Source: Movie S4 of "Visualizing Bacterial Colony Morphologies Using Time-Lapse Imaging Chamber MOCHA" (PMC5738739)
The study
The authors build a humidified chamber with a computer-controlled camera and use it to film microbial growth at the millimetre-to-centimetre scale, on agar and at liquid surfaces, over days to weeks.

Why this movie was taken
It is one of two movies made to study pellicles, biofilms at the air-liquid interface, here in a larger vessel than a tissue culture well. A 500-ml glass beaker holds 250 ml of MSgg liquid medium inoculated with an overnight culture of Bacillus subtilis E42. The glass cover was left off to avoid condensation, so the beaker is open to the air. Single view; the camera faces down into the vessel. Ordinary colour photography, with no fluorescent marker; bright patches can be reflections of the lamps. The general setting was one picture every 10 min, but the interval for this file is not stated. No clock or scale bar is visible in the two frames checked.

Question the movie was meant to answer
How does the surface of a Bacillus subtilis liquid culture change over time after inoculation?

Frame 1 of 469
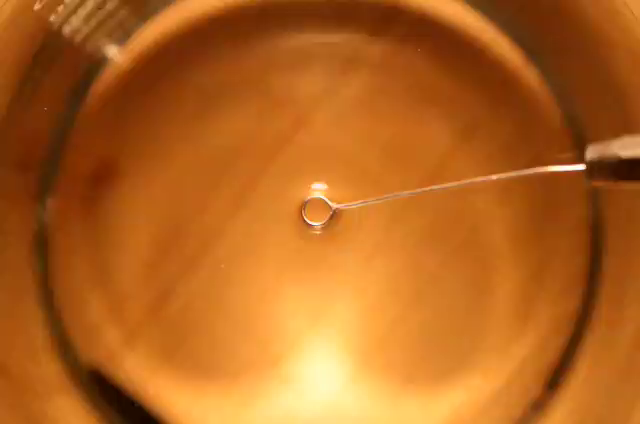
The system is a standing culture of *Bacillus subtilis*, a motile soil bacterium that can build a floating biofilm, or pellicle, where liquid meets air. In other studies, growing cells deplete oxygen in the unstirred liquid and swim by aerotaxis toward the surface. There, part of the population switches from motility to matrix production: phosphorylated Spo0A induces SinI, which relieves SinR repression of the operons for exopolysaccharide and TasA fibres. The matrix holds chains of cells together, and the BslA protein coats the film and makes it water-repellent. MSgg, whose carbon comes from glycerol and glutamate, favours this program. Continued growth within a confined sheet typically compresses it until it buckles into wrinkles.

The movie asks when and where such a film appears across a beaker-wide surface, and how it changes as it ages. Here the culture is still at its starting point, with no visible pellicle: the liquid surface is smooth, without patches, rafts or folds, and still reflects the lamp softly. A wire loop lies at or close to the surface, probably as an inoculating tool or a focusing aid. Any cells present are presumably dispersed and too sparse to see at this scale, so a bare surface does not mean an inactive culture.

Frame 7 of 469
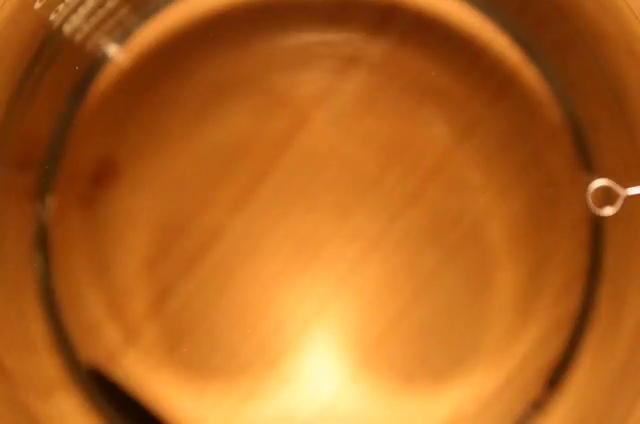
The culture still behaves as a plain liquid, with no film joining cells at the surface. The loop was probably touching the liquid in the first frame, since the small bright distortions beside it suggest a meniscus, and these vanish as soon as it lifts away. It then moves out past the beaker wall without visibly dragging a sheet with it, and the surface it leaves shows no tear, fold or trail. A cohesive, matrix-bound pellicle would be expected to stretch, wrinkle or tear when touched this way, although a very sparse layer of cells could escape notice.

The smooth withdrawal looks like a hand movement, so these frames were probably taken within seconds rather than 10 min apart, too short for growth or matrix gene expression to change the surface. The loop may have just delivered the inoculum or tested the surface; the frames cannot tell which.

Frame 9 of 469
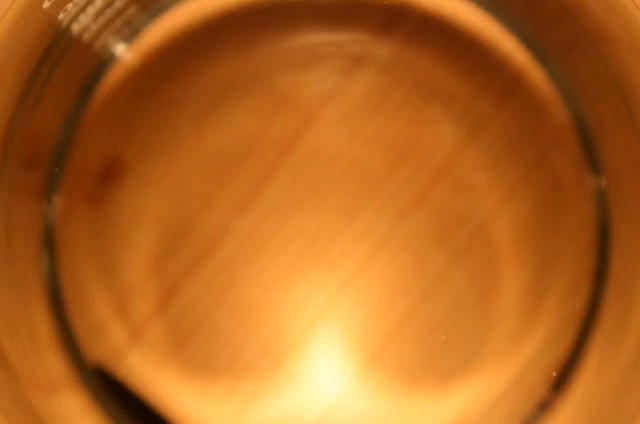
The culture is still a clear, film-free liquid, and its cells are probably just starting to adapt to MSgg after coming from the overnight culture. Diagonal streaks, which look like the grain of a surface beneath the beaker, still show through the medium. If so, the suspended cells are too sparse to scatter much light. The streaks look slightly crisper now, but a small shift in view or focus explains this better than clearing of the culture.

A pale, curved shape crossed part of the surface briefly and left no trace. It came with new highlights at both beaker walls, so it was most likely a passing reflection and not a floating raft of cells, which would persist and drift or spread.

With the loop gone, the culture appears undisturbed. Fading of the streaks would be a useful early sign of growth, before matrix-bound cells form a visible skin.

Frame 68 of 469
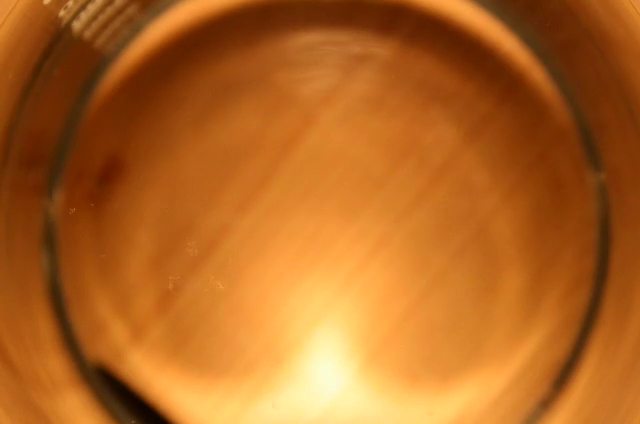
The culture's first visible surface material is a scatter of small, pale, irregular flecks, some in lacy clusters. They may be early rafts of *B. subtilis* cells held together by matrix, but the open beaker also collects dust, and the frames cannot tell these apart. Similar flecks sat near a different stretch of the wall earlier and did not stay there, so they seem to drift. A surface that lets particles wander still behaves as a liquid, since a continuous pellicle would lock them in place.

The streaks beneath the beaker remain readable, so the suspended cells still scatter too little light to cloud the medium noticeably. If frames are 10 min apart, this interval is about 10 h, long enough for growth and perhaps for some cells to begin making matrix, but neither is shown here. Flecks that enlarge, join and stop drifting would favour rafts over dust.

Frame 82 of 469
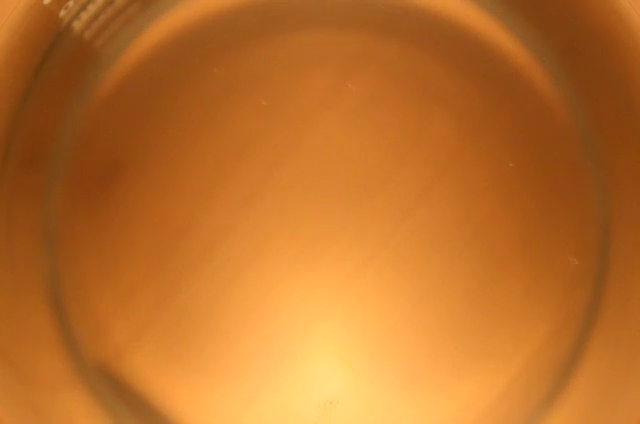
The suspended *B. subtilis* population has now grown dense enough to cloud the medium. The streaks beneath the beaker and the dark wall outline lose contrast together, to about three quarters of the clear-culture value halfway through and to less than a third by the end. Lens fog or lost focus fits poorly, because the small surface flecks stay crisp while features seen through the liquid fade.

The rise looks exponential, as expected while each doubling adds as many scattering cells as all earlier growth combined. But at 10 min per frame the haze doubles roughly every 20 min, which is quick for growth in a minimal medium such as MSgg. The true interval may be longer, or haze may not track cell number simply; a thin layer of cells at the surface could add to it. In the last frame the loss nearly stops, probably because the dense cells now use oxygen faster than the still surface supplies it. Oxygen itself is not visible here.

The surface still flows: the flecks keep changing position, and no sheet or wrinkle holds them. They have not enlarged or joined, which weakens the earlier suggestion of matrix-bound rafts and makes dust more likely.

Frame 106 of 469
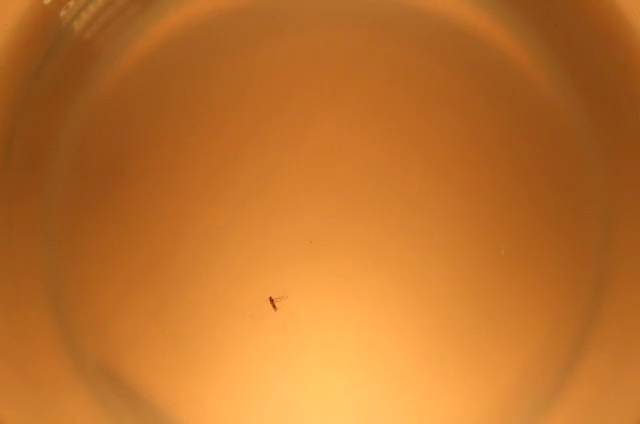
The *B. subtilis* population keeps thickening the liquid, but much more slowly than during the sudden clouding just before, and it has not yet tied the surface into a film that resists movement. Streaks and submerged wall outline fade together, from about a quarter to about a tenth of their contrast in the clear culture, over about 4 h at 10 min per frame. A shift from exponential to slow, steady growth is what oxygen limitation in an unstirred vessel would produce, though oxygen is not visible and a thin layer of cells at the surface could contribute.

Small winged insects, probably gnats, land in the second half and become accidental probes of the surface; two are present in one view, none in others. They stay sharp while the wall blurs, so they most likely sit on the surface. From view to view an insect jumps to a new place and heading without leaving a lasting track or fold, by currents or its own struggling, whereas a stiff, matrix-bound pellicle should hold it. The remaining pale flecks also keep changing position. Matrix production may have begun in some cells, but no connected sheet is evident.

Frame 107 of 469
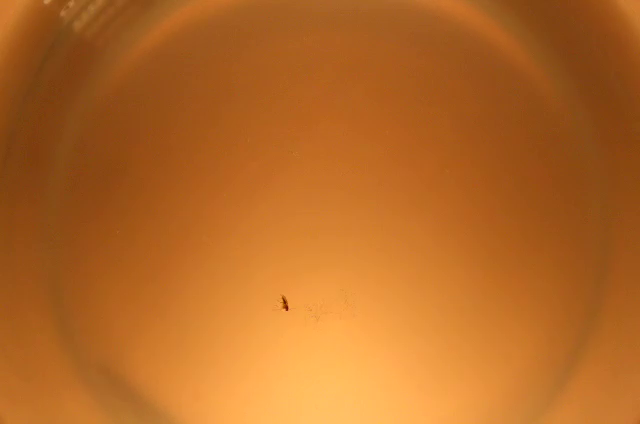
The *B. subtilis* culture still has a fluid surface, with no sign of a matrix-bound sheet. The gnat has swung nearly end for end, its darker end and its legs or wings now facing the opposite way, while staying almost in the same spot. The small flecks seen elsewhere have also left their places, and others appear at new sites. Air-driven currents, convection or the insect's own struggling could cause this, but cells tied together across the surface should resist it.

Faint, lacy marks now lie beside the gnat. They may be drifting flecks, shed fragments or a disturbed thin layer of cells, though video compression could leave similar traces, so one view cannot make them evidence of a film. Marks that stay put and keep their shape would suggest a layer stiff enough to hold an imprint. The cloudiness barely changes, as expected if this step is only about 10 min, too short for much growth.

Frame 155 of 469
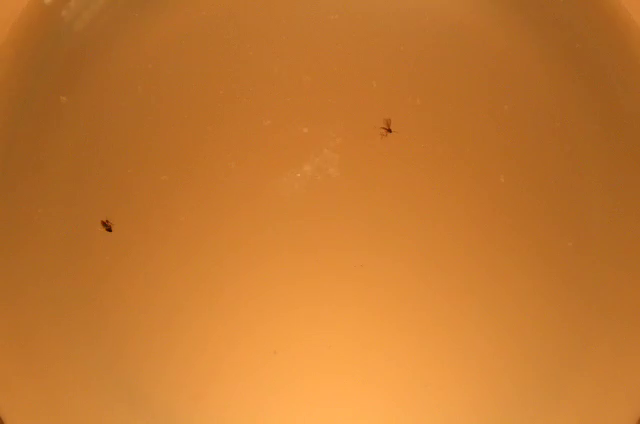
The *B. subtilis* culture sets its surface within an hour or two, probably as a weak film connects across the beaker. For roughly the first hour, at 10 min per frame, the gnat still jumps and turns and the pale flecks reshuffle between views. Then the whole pattern locks: gnat, flecks and a lacy patch beside the gnat hold nearly the same arrangement and afterwards only creep. A dead insect alone would not stop flecks across the surface at the same moment; calmer currents could, but matrix-linked cell chains fit better. In other work, chains of *B. subtilis* cells form a dense net at the interface and then unify into a monolayer [PMC6499031].

The layer still yields: the gnat slowly separates from the patch, and dark specks drift the opposite way, so material moves apart a little.

Similar lacy marks lay beside the gnat before the surface locked. The patch now persists and becomes more opaque, perhaps growing cells and matrix, or debris caught in the film. The beaker wall's lower outline disappears, so cells in the liquid, at the surface, or both scatter more light. A second insect arrives late without scattering the flecks. No wrinkles show, so any film has probably not built enough compression and stiffness to buckle.

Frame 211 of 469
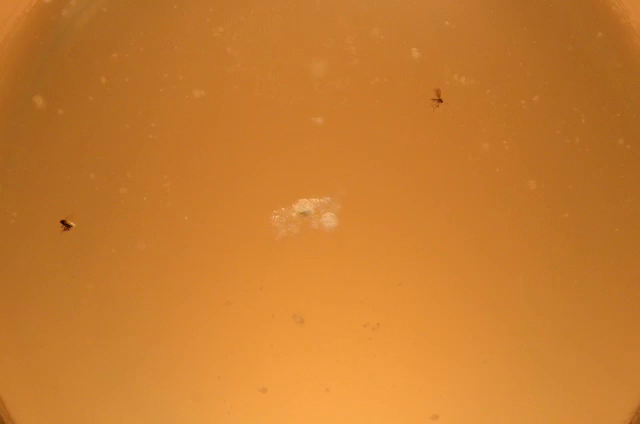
The surface layer is now growing from separate foci while it stretches outward, so the *B. subtilis* pellicle is probably gaining mass but is still soft. Pale flecks become larger and more numerous, and the lacy central patch thickens steadily into rounded, opaque lobes. Growth in place fits this better than the dust suggested earlier. The specks that look dark against the brighter area enlarge too, so they are probably similar aggregates seen in reversed contrast. The open beaker and the late greenish core of the patch also leave a fungal contaminant possible.

The insects move apart toward opposite walls, while the patch and lower specks go the other way from an upper fleck. The later insect turns early, then keeps its heading, as if the layer had gripped it. The opposite drifts noted earlier now look like one stretching layer. Film growth, surfactin-driven spreading or slow convection could drive this. With material moving apart here and no wrinkles, compression has not visibly built up, over about 9 h at 10 min per frame.

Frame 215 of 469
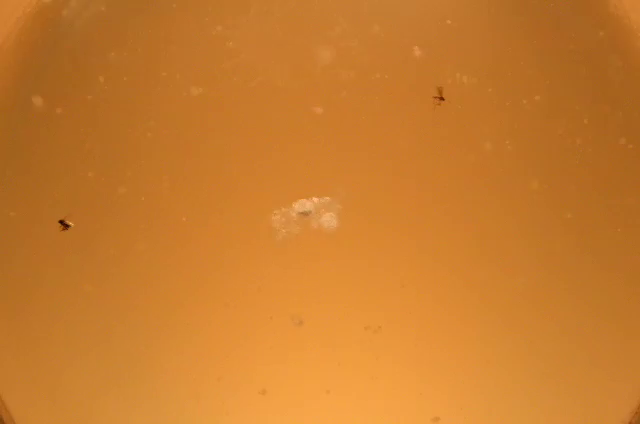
The *B. subtilis* surface layer is still soft and spreading, but not evenly. Over about 40 min, at 10 min per frame, the central patch stays almost in place while flecks, specks and insects on all sides creep away from it. Both insects keep their headings, as expected if the film grips them.

The fastest movers are a small fleck beyond the patch and a fainter, blurred aggregate farther out. Both travel steadily toward the far wall, while flecks nearer that wall and to either side barely shift. The film therefore probably thins and stretches between patch and fleck, and material crowds together closer to the wall. If the blurred aggregate hangs below the surface, slow convection beneath could be carrying it instead.

This refines the earlier picture of one layer moving apart: some compression may already be starting near the far wall, though without wrinkles. The patch does not clearly enlarge, so growth is too slow to resolve here.

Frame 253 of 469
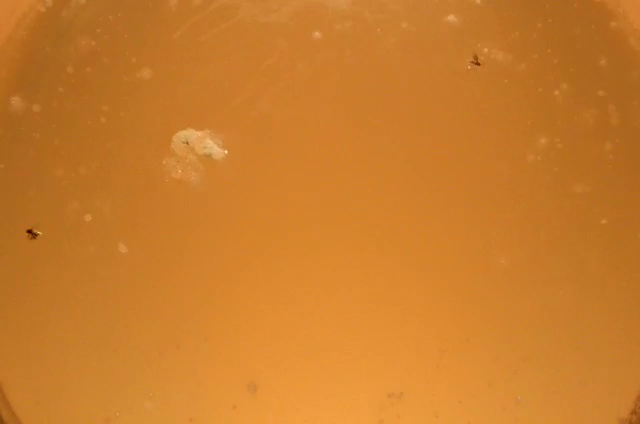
The *B. subtilis* surface film is being drawn outward from a widening clear centre, and probably compressed against the walls. Over about 6 h at 10 min per frame, the lobed patch barely moves at first, then accelerates toward one side of the far wall, turning slightly. Insects and lower specks also move outward, but those nearest a wall travel less, so the patch closes on the insect ahead of it. This corrects my last note: the patch sat near the centre of the spreading but was not its source. Warm liquid rising in the centre, surfactin-driven spreading or new film growth could drive it.

Fine, branched lines appear near the far wall, then shift outward and partly straighten. They may be the first folds where compressed, matrix-bound film buckles, though stretched strands are possible. Meanwhile, the patch becomes denser and more greenish-grey, and a tiny fleck enlarges into a flake. Both suggest continued growth, but the colour keeps a sporulating fungal contaminant plausible for the patch.

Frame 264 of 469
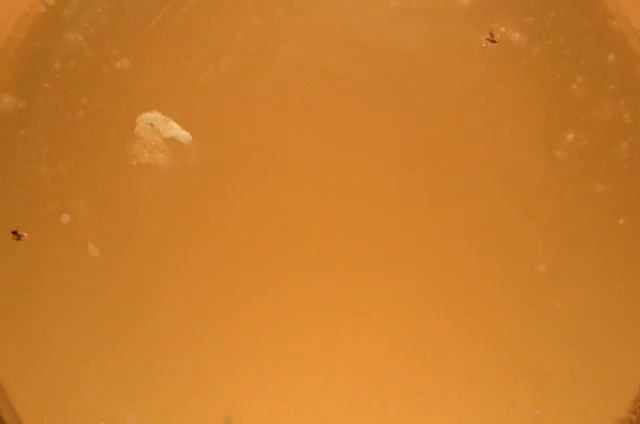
The *B. subtilis* surface film is still moving from the centre toward the walls, where it is crowding together. On the insect's side, the lobed patch travels farther than the two flakes, and the flakes farther than the insect next to the wall, so the gaps between them shrink. The insect and nearest flake lose roughly an eighth of their spacing in just under 2 h, at 10 min per frame. The patch slows from its earlier pace as it nears the wall, perhaps because film packed ahead resists it.

No clear wrinkles form, so the film may thicken in its plane or slide against the glass before it buckles. The fine lines near the far wall move outward and fade without multiplying, which weakens my suggestion that they were first folds. Late in the interval a faint, irregular edge appears toward the far wall, separating the flecked film from a slightly paler, smoother centre. It may mark where younger film replaces the older layer.

The patch moves almost undeformed, so it is probably stiffer than the surrounding film. The flakes enlarge by roughly a quarter to a half in area, consistent with continued growth. The patch's greenish tint fades toward cream; a pigmented fungus is therefore less certain, though lighting also varies.

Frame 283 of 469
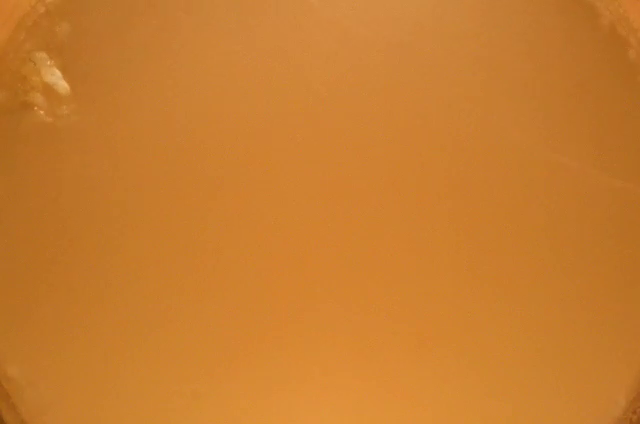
A smoother, paler surface layer replaces the older flecked *B. subtilis* film from the middle of the beaker out to the glass. Over about 3 h at 10 min per frame, the two meet along a distinct, scalloped front, and flecks, flakes and patch withdraw ahead of it until only the patch and some material along the far wall remain in view. Patch and flakes speed up together, the patch to about three times its slowest recent pace, so packed film was not holding it back for long. It slows only at the end, near the glass, where it turns and narrows as if tilting or crumpling. The flakes close on each other before leaving view.

In other work, the *B. subtilis* pellicle climbs the vessel wall, an effect attributed to surfactin [PMC6499031]. That may be happening here, but convection could also carry the layer, and this view cannot show climbing clearly.

The pale centre is probably a young, even film and not open liquid: it scatters more light than the film it replaces, its front keeps a sharp outline, and a few dark streaks appear inside it, one persisting as a faint line. Haze from suspended cells could still contribute. No widespread wrinkles form.

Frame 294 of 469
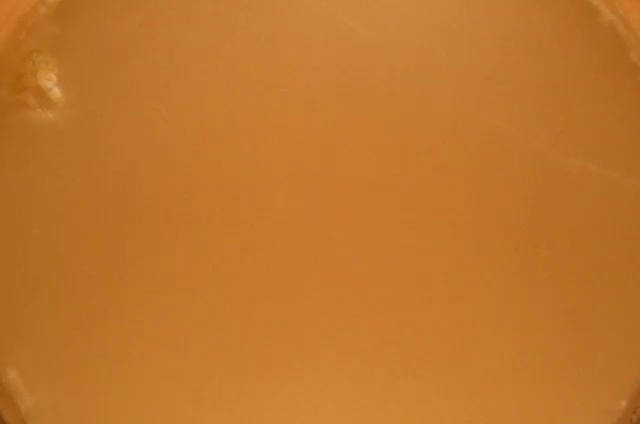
The *B. subtilis* surface has nearly stopped moving outward, and the pale layer that spread from the centre has probably come to rest as a continuous, thin film. A faint line near the wall opposite the lobed patch, first seen as the layer arrived, stays in place and sharpens, while a shorter one lies near the far wall. Earlier fine lines drifted outward and faded, so lines that stay put suggest a surface that now resists flow. They may be first folds or seams between sheets of matrix-bound cells, although a strand of debris or a reflection remains possible. The middle stays featureless, with no lasting relief; its brightness changes look like lamp flicker.

The patch creeps only slightly closer to the glass and looks smaller and more crumpled. Tilting or being drawn up the wall would foreshorten it this way; loss of biomass is less likely. Pale material becomes more distinct along the near wall, consistent with film piling up or climbing there. At 10 min per frame this takes just under 2 h.

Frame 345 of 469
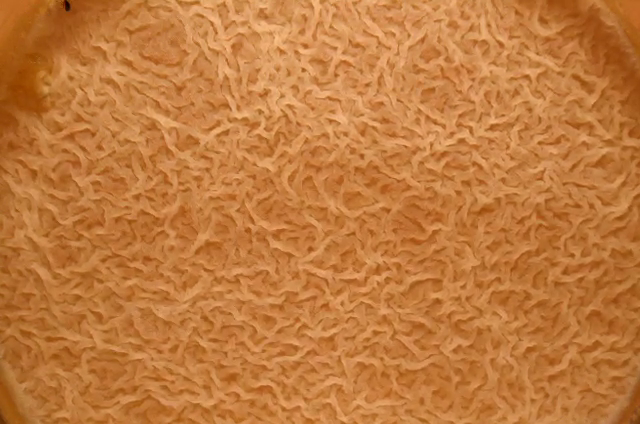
The *B. subtilis* pellicle has become a stiff, continuous sheet that buckles under its own growth. Short, separate ridges appear across most of the surface in the first 1.5 h or so, at 10 min per frame, then branch, join and deepen for another 7 h. The smooth centre was therefore probably already a thin, even film.

Ridges emerge over the whole sheet within about an hour. The part toward the far wall shows its lasting pattern some 20-30 min before the middle, though lighting and video compression blur so small a lead. Near-simultaneous buckling in many orientations suggests compression from cells dividing and adding matrix throughout a sheet confined by the glass. The average spacing of the relief hardly changes while its contrast rises about eightfold, so folding amplifies a length probably set early by the film's thickness and stiffness, as expected of an elastic film held by exopolysaccharide and TasA. Localized cell death, which focuses wrinkles in *B. subtilis* colonies, could help set fold sites, but is not visible here.

The folds are not fixed to the glass: they drift and spread slightly relative to the crust on the wall. The sheet also turns paler and more opaque, consistent with thickening. The lobed patch stays near the glass, increasingly obscured, beside a darker gap in the wrinkled sheet.

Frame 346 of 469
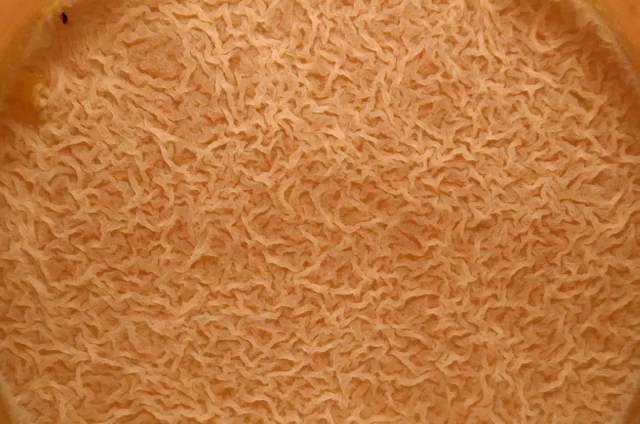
The *B. subtilis* pellicle shows no clear change in this interval: its folds keep the same shapes, branch points and neighbours. The fold network, lobed patch, dark insect and beaker wall all shift in nearly the same direction by similar amounts, so the camera or beaker probably moved; this is not the film flowing or being drawn up the glass. At about 10 min per frame, the step is also too short to expect much growth, matrix production or new buckling to show.

If the beaker was nudged, the film came through without visible tearing or unfolding, as expected of a cohesive sheet held by matrix and probably supported at the wall. If only the camera moved, the frames say nothing new about its strength.

A few rounded areas carry shallower relief than the folds around them, most clearly one near the insect. The film there may differ in thickness, stiffness or growth, but these views cannot tell which.

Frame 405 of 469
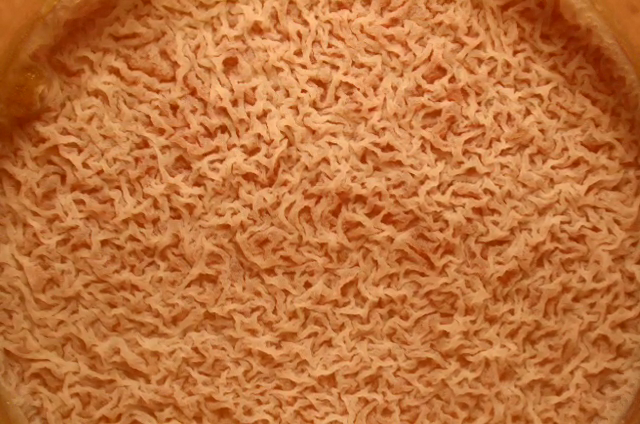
The *B. subtilis* pellicle keeps gaining material and is still sliding outward, so its folds rise higher while the whole network spreads. Over about 10 h, at 10 min per frame, neighbouring folds move apart by about 6% in each direction relative to the crust and patch on the glass, which stay put. Average spacing of the relief grows by a similar amount or a little more, and its contrast increases by more than half. Growth within a sheet that yields at the wall could do this, for example if film slides or climbs along the glass. Major branch points stay recognisable, so the matrix network amplifies an established pattern instead of rebuilding it. Ridges broaden and valleys become dark clefts between them.

The rounded, shallow area near the insect's former site shrinks as folds encroach, and a small round hollow nearby persists and darkens. These spots may be thinner or less active film. The insect leaves early without visibly disturbing the folds.

The valleys turn redder while the ridges do not. *B. subtilis* makes pulcherrimin, a red iron-bound pigment that accumulates as biofilms age [PMC10356805], and MSgg supplies iron, so pigment is possible. But the valleys also darken, and light trapped between tinted walls looks redder, so deeper shadow could suffice.

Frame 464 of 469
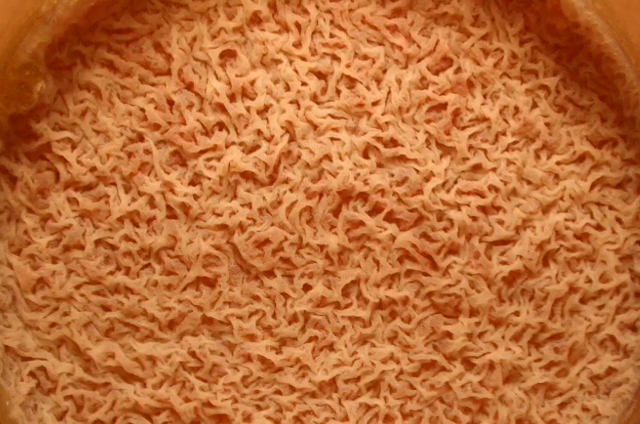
The *B. subtilis* pellicle has passed its main growth phase and is now mostly refining a pattern it keeps. Over about 10 h, at 10 min per frame, the same folds, junctions and rounded hollows remain recognisable, but the network continues to spread outward, by about 3-4% in each direction, against crust fixed on the glass. Relief contrast rises only about a tenth, so folding is levelling off. The ridges look slimmer and sharper, and the hollows somewhat more open, as slow stretching would produce; water loss from the crests or shrinkage of the matrix could add to it.

The film near the far wall darkens below a pale, crusty rim. Evaporation from the open beaker may be lowering the liquid and pellicle away from material stuck to the glass, though fold shadows could add to this.

Insects visit repeatedly in the second half, along the walls and well out on the pellicle, and each is gone in later views. None leaves a visible dent, tear or track, and none is carried along as the early gnats were, consistent with a sheet strong enough to bear them. Nutrients are probably running low, and in other studies cells in ageing biofilms sporulate, but neither is visible here.

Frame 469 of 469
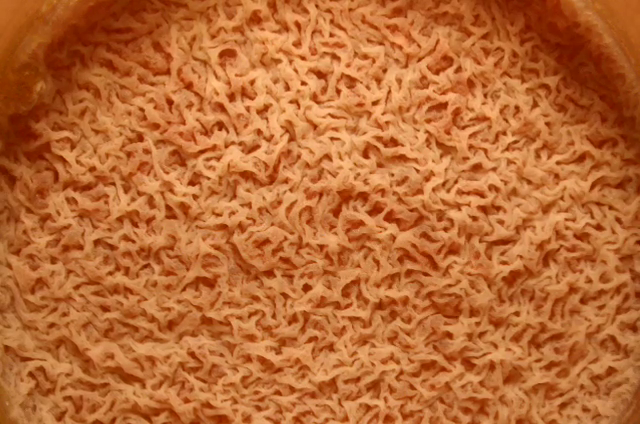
The *B. subtilis* pellicle ends the movie without visible change: over about 50 min, at 10 min per frame, its folds, junctions and round hollows keep their shapes and places. Any remaining growth, drying or matrix shrinkage is too slow to resolve here, which fits the slow refinement described last time. It does not show that the cells have stopped metabolising.

A dark insect rests beside the crusty material at the wall, then it or another appears farther along the wall, and then none is visible. The folds beneath show no dent or tear. Early insects drifted with the fluid surface and later seemed gripped by the soft film, whereas this visitor apparently comes and goes freely. That suggests a matrix sheet firm enough to bear it, perhaps helped by a water-repellent BslA coat, although it may have stood partly on the glass.

Over roughly three days, then, the culture clouded, formed a mobile film, and set into a stiff sheet that buckled and kept its folds.

